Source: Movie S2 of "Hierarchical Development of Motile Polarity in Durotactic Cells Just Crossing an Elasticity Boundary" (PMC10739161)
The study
The authors culture mouse NIH/3T3 fibroblasts on photocured styrenated gelatin gels, either of one uniform stiffness or patterned with a stiff square on a softer base. They study cell migration, cell shape and focal adhesions in relation to substrate stiffness.

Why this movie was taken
It appears to be one of four control movies (M1 to M4) of cells on homogeneous gels of different elasticities; a fifth movie shows a cell on a patterned gel. The stiffness for this file is not stated; uniform gels in the study include 25, 40, 150 and 250 kPa, and 40 kPa is only a guess from file order. The cells stably express paxillin, a focal adhesion scaffold protein, fused to the yellow fluorescent protein Venus. The image is a single greyscale panel, presumably Venus-paxillin fluorescence. A printed clock runs from 0 m to 40 m (taken as minutes) in the first and last usable frames; 12 frames in all. No scale bar is visible in the frames shown.

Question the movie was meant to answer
How do the outline, position and paxillin signal of a cell on a gel of uniform stiffness behave over this period?

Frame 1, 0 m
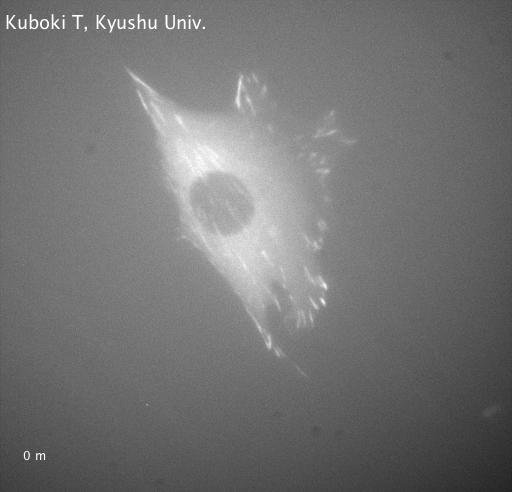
A single fibroblast is gripping a gel of uniform stiffness and pulling on it through focal adhesions, clusters where integrins bind the gelatin and connect through proteins such as paxillin to contractile actin bundles. In fibroblasts generally, small adhesions form under advancing lamellae, then either disassemble or grow and elongate under actomyosin tension, while adhesions at the rear must release for the cell to move. A stiffer substrate usually supports larger, longer-lived adhesions. With no stiffness gradient here to steer it, any direction the cell takes should come from its own polarity.

Venus-paxillin marks the adhesions as bright streaks above a diffuse cytoplasmic pool, which is brightest where the cell body is thick and largely excluded from the oval nucleus. The cell is already spread and polarised. Long streaks run along the axis of its tapered end beside the nucleus, as expected for mature adhesions under tension. The broad side opposite the smooth, straight flank carries many shorter streaks and dots, clustered in separate protrusions whose thin lamella is almost too dim to see. That side is probably the exploratory front, and the tapered end a possible tail. At the opposite narrow end, a faint strand lies beyond the last bright streaks, perhaps a retraction fibre. One frame cannot show which adhesions are growing or which way the cell will move.

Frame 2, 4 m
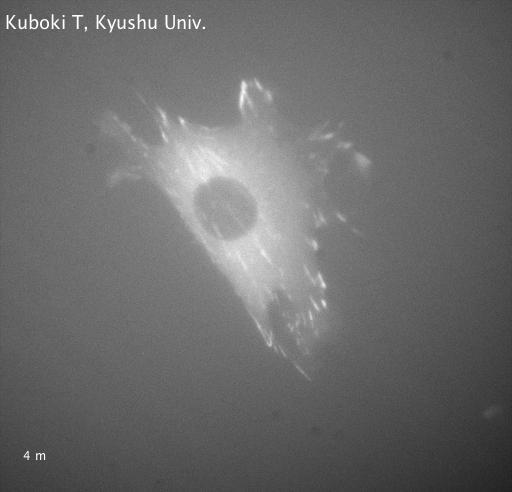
The fibroblast is letting go at one end while probing outward at several others. At the tapered end beside the nucleus, the long adhesions at the tip have been lost and the cell margin has drawn back, leaving shorter streaks and a faint strand, probably a retraction fibre. Contractile actin bundles probably pulled the end in once its integrin links weakened. The nucleus has shifted slightly the opposite way, as that release would allow.

Beside the retracted tip, dim Venus-paxillin projections now reach beyond the former flank, so this end is not simply a tail as I suggested; new lamella is probably spreading there. On the broad side, a protrusion has pushed farther out and gained a bright patch near its tip, consistent with new adhesion assembly. Near the opposite narrow end, several streaks hold their places while dim signal spreads beyond them. With protrusions on both sides, the cell has not clearly committed to one front.

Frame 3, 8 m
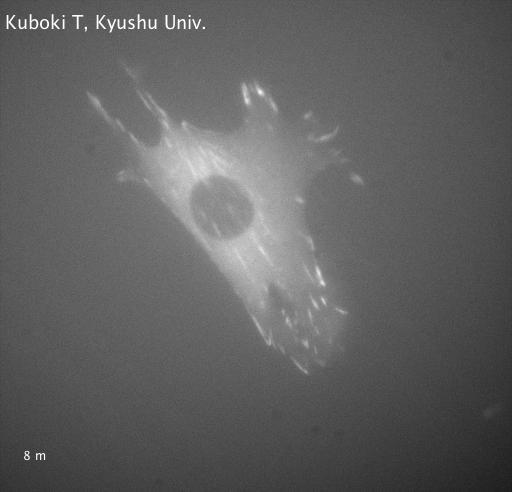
The fibroblast is stretching along its long axis while giving up ground on its broad side. At the tapered end beside the nucleus, two narrow processes now reach well past the previous margin, with Venus-paxillin streaks along their length. The strand I called a probable retraction fibre lies on the path of one of them, so it was either an early protrusion or a track for re-extension. The other has grown from a dim flank projection. A second, smaller projection lower on the flank has shortened, so spreading there did not last.

On the broad side, several peripheral adhesions have gone and the edge has pulled in to a smooth concave arc, as expected when actomyosin tension draws in a margin held only at its remaining anchors. The outlying patch has shrunk and now lies farther along the margin toward the narrow end, with little inward movement. Adhesions that hold the gel barely move, so it was either dragged along a loosely attached edge or replaced by a new one. At the opposite narrow end, dim lamella has spread outward with new small streaks. Both ends are extending, so the cell is elongating without a clear front.

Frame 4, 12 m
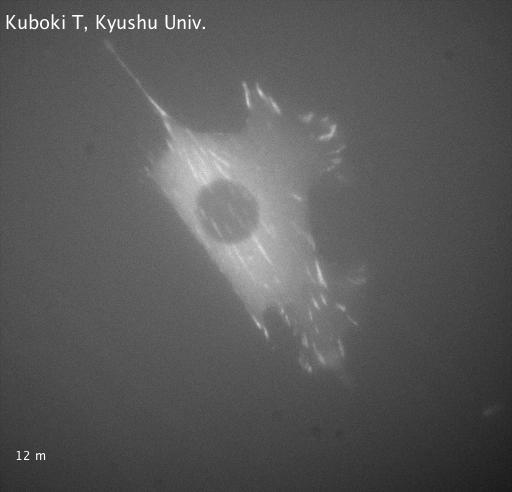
The fibroblast is withdrawing at the end beside the nucleus, so the two-ended elongation I described did not last. One of its two processes is gone, and the flank projection has shrunk to a few dots near the cell margin. Their adhesions probably released or disassembled, letting contractile actin draw the membrane in. The other process is now a single thin, straight strand reaching clearly farther out, probably a tense tether still anchored at its tip. Paxillin streaks between its base and the nucleus run nearly parallel to it, suggesting a shared line of pull, and the nucleus has moved slightly away from this end.

On the broad side, short streaks have gathered in an arc around one protrusion, consistent with fresh adhesion assembly, although its outlying patch has vanished. A dim new projection appears farther along that side. At the opposite narrow end, the strip of lamella and edge adhesions that closed off a notch is lost, so the notch now opens outward, while neighbouring lamella has advanced with streaks beneath it. The balance now leans away from the tethered end, but the cell body has barely moved.

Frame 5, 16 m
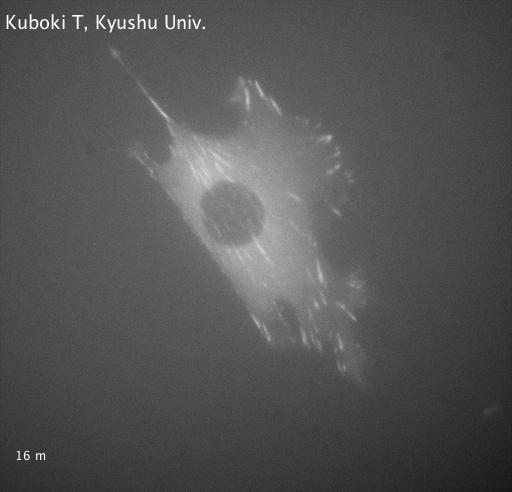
The fibroblast is rebuilding its edge on several sides at once, with the broad side making the most coordinated gain. There, the arc of short Venus-paxillin streaks has broken into smaller spots, and new ones have appeared beyond it along the concave margin. Old adhesions are probably disassembling as a dim lamella spreads and nucleates new ones. The small projection farther along has developed a fan of fine streaks, and a neighbouring streak has lengthened, consistent with maturation under tension.

At the narrow end, dim lamella with fine streaks is partly filling the notch, while nearby tip adhesions are lost, so this end is being remodelled rather than simply retracting.

The tether's tip has drawn back slightly, with a small bright spot at its end, yet the strand stays straight; its anchor probably slipped without fully releasing. A strong streak at its base still holds. Beside it, the flank projection has re-extended, so its earlier shrinkage was temporary. The nucleus has edged away from the tether, mostly along the cell's long axis, so the cell body is not yet following the protrusions on the broad side.

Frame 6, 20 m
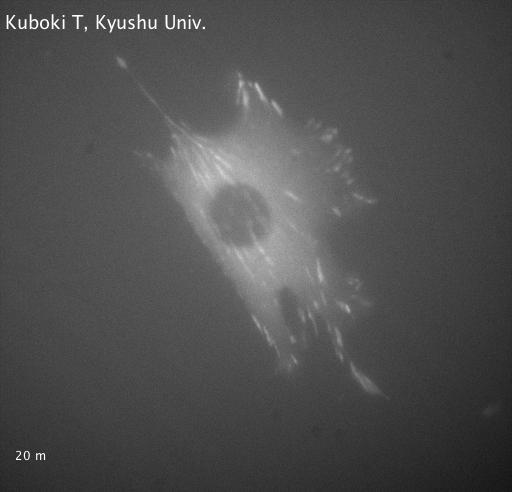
The fibroblast is now reaching at its narrow end and along its broad side while its hold beside the nucleus weakens, so the tilt away from the tether is becoming clearer. At the narrow end, the dim lamella at the far tip has given way to a slender process carrying a long Venus-paxillin streak, probably an adhesion elongating under actomyosin pull. The neighbouring lobe has also extended and gained small streaks near its new tip. Between them, the notch has become a narrow dark gap with dim lamella alongside.

On the broad side, the arc of adhesions has moved outward and a new streak projects beyond it, consistent with assembly under an advancing edge. Farther along, the streak I read as maturing has shortened, so it was not stabilised.

The flank projection is shrinking again. The strong streak at the tether's base has almost disappeared, so an adhesion there has probably disassembled, and the tip has slipped closer to the cell. The strand remains straight and so is probably still under tension. The nucleus has made its largest step yet, about an eighth of its diameter, away from the tether and toward the broad side. Many adhesions around it have barely moved, so it is sliding over fixed anchors rather than being carried with them.

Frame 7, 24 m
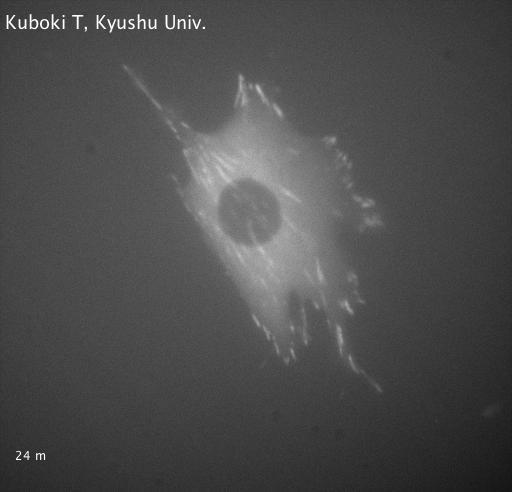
The fibroblast is now shifting its body toward the broad side, and the nucleus makes one of its clearest moves so far in that direction. Behind it, the tapered margin has drawn in, the flank projection has largely retracted, and the edge beside the tether has become a deeper concave arc. The tether itself is no longer giving way as fast: its tip has slipped only slightly, and although its end spot is gone, the strand carries more Venus-paxillin along its length, with short streaks near its base. New adhesion is probably assembling along the strand, though cytoplasm squeezed into it could also brighten it.

On the broad side, inner adhesions have disappeared and new clusters lie beyond the old arc, consistent with turnover beneath an advancing lamella. A streak beside the nucleus has lengthened, probably under tension.

The narrow end is no longer gaining. The dim tip of its lobe has pulled back slightly, though the lobe keeps its streaks, and the slender process has thinned to a strand whose tip stays in place. The long streak I read there as an elongating adhesion therefore did not stabilise, but streaks at the base of that process are now strong, so contraction is uneven around the cell.

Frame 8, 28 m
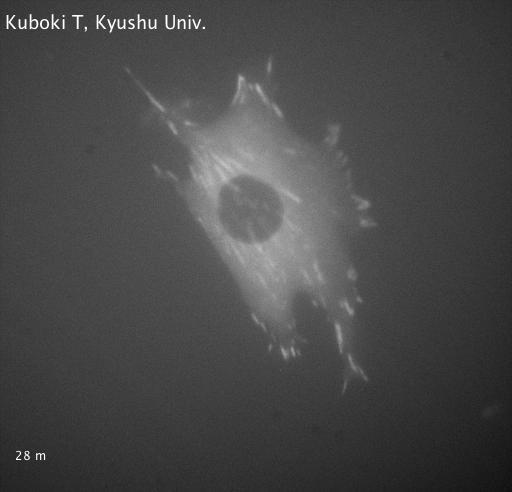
The fibroblast's shift toward its broad side has stalled: the nucleus has barely moved, and the end I described as weakening is probing again. The flank projection has re-extended with fresh Venus-paxillin streaks, and dim signal has spread beside the tether, probably new lamella. The tether's outer tip has dimmed, but a streak nearer the cell has brightened, so paxillin is probably concentrating at a more secure inner anchor. I was too quick to read this side as a committed rear.

On the broad side, several spots in the arc have faded while a dim patch pushes out at its edge nearer the tether, so protrusion there is becoming more local. A new isolated streak lies beyond the peak between this arc and the tether, probably under lamella too thin to see.

At the narrow end, the strip bridging the notch is gone, leaving a wider gap. The pointed protrusion's tip has pulled back and forked, consistent with one anchor releasing as another forms.

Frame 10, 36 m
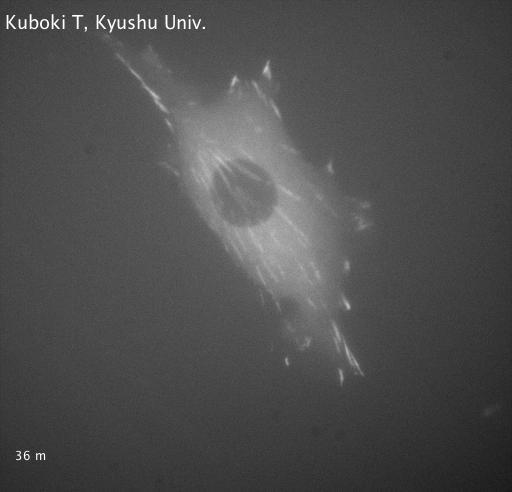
The fibroblast has rebuilt its grip at the tethered end, and the nucleus has moved clearly toward it, by nearly a fifth of its diameter relative to adhesions fixed on the gel. Most of its earlier shift toward the broad side remains, so it has turned along the long axis rather than retraced its path. Dim lamella has filled in beside the tether, whose Venus-paxillin streak has lengthened outward, consistent with adhesion assembly and strengthening under tension. The slipping I saw earlier was therefore not the start of a final release. The nucleus now overlaps streaks that lay ahead of it and have kept their places, so it has slid across adhesions still attached to the gel; actin bundles pressing on it could deepen the same pattern.

At the opposite narrow end, the thick part of one lobe has drawn back, leaving an isolated adhesion and scattered small ones, although faint lamella occupies part of the notch. The neighbouring point keeps long streaks, so this end has not fully released. The broad side has lost its projection nearer the tether and pulled in, while its arc is dimmer and scattered. The cell is therefore narrower for its length, with its inner streaks still lying mostly along the long axis, as before. The isolated streak beyond the peak has thickened, so that adhesion persisted.

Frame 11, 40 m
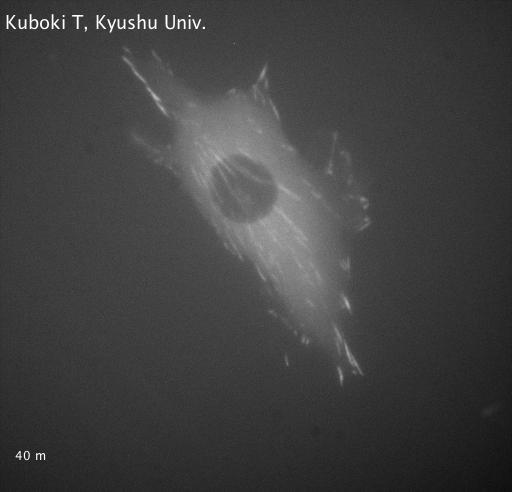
The fibroblast has slowed its drift toward the tethered end and is probing sideways again, so that end has not become a settled front. The nucleus edges only slightly that way, while the streaks it overlaps keep their places, supporting adhesions fixed to the gel beneath it. The tether's faint outermost part is gone, but its main Venus-paxillin streak is now strong, so the inner anchor probably still carries load. The lamella beside it has gained a fine streak at its own edge.

The flank projection has extended again. On the broad side, a spot has become a thin outward streak, and a dim arc links it toward the older adhesion cluster, probably marking a new lamella. Between broad side and tether, the peak has lost one adhesion and narrowed to a point, as expected when tension draws in a margin between anchors. Cell margin has largely filled the notch at the narrow end, whose long streaks persist.

Over 40 minutes, this cell has repeatedly probed and retracted. Its nucleus has kept a small shift toward the broad side but moved back and forth along the long axis. On related styrenated gelatin gels, 3T3 cells are described as moving randomly where stiffness gradients are weak (PMC3798417), but one cell over this time cannot separate random from directed movement.

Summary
This fibroblast moves by balancing two processes. Lamellae spread and build integrin adhesions, marked by Venus-paxillin, while actomyosin probably pulls the margin in wherever adhesions release. The cell begins spread, with a tapered end beside the nucleus and a broad side carrying many small adhesions (0 m). The tapered end retracts at 4 m, sends out two processes by 8 m, then keeps one as a thin tether (12 to 20 m). The tether slips and loses the strong adhesion at its base by 20 m, then gains paxillin along its length from 24 m. Adhesions turn over along the broad side. The nucleus first moves away from the tether along the long axis, then toward the broad side as well (20 and 24 m), and stalls at 28 m. By 36 m it has moved back toward the tethered end, where new lamella has filled in beside a longer paxillin streak. At 40 m that streak is strong, the narrow end's notch has largely filled and side projections are probing again. The early signs of a fixed rear did not last: the cell remodelled its edge throughout without committing to one front.

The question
The movie answers partly. The outline changes continually, from a broad-sided wedge (0 m) through a broad tethered form (length about 1.7 times width at 20 to 24 m) to an elongated body (over twice as long as wide at 36 to 40 m). The cell stays near its starting place: at 40 m the nucleus lies about 0.4 of its own diameter away. Relative to adhesions fixed on the gel, it kept its shift toward the broad side but reversed most of its movement along the long axis; at 44 m it moves away from the tether again. Paxillin streaks assemble, shift and disappear at the edges, while many beneath the body last longer and lie along the cell axis. Total brightness is not comparable because the background also dims. In the three sibling movies on uniform gels, single nuclei moved roughly 0.05, 0.6 and 1.2 diameters in 44 minutes, and about 3 on the patterned gel. One cell each, with the stiffness of this gel unstated, cannot show a stiffness effect, and uniform stiffness does not by itself keep a cell in place.

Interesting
1. The process at the tapered end retracted by 4 m, regrew to its old tip by 8 m and well beyond it by 12 m, then slipped back and nearly stopped close to that first tip position (24 and 28 m). The cell may reuse retraction fibres or adhesion remnants as tracks and anchors. Confidence is moderate for the return, low for the cause. Label membrane and integrin, image faster, and cut the strand with a laser.

2. Projections on the flank were extended at 4, 16, 28 and 40 m and had shortened between some of these times. This could reflect a protrusion-contraction cycle of roughly 12 minutes. Confidence is very low: the site shifted, one projection of 4 m went on growing to 8 m, and the last was longer still at 44 m. Use kymographs of many cells, with Rac and Rho sensors and myosin inhibition.

3. The nucleus moved over streaks that kept their places, both early (a streak fixed beneath it from 4 to 16 m) and late (28 to 40 m). Adhesions beneath the nucleus may anchor actin cables that help steer it, although some bands over it could instead be grooves pressed by those cables. Confidence is high for the passage, low for steering. Image actin and the nucleus with TIRF and confocal sections, then disrupt LINC complexes, which couple nucleus to cytoskeleton.

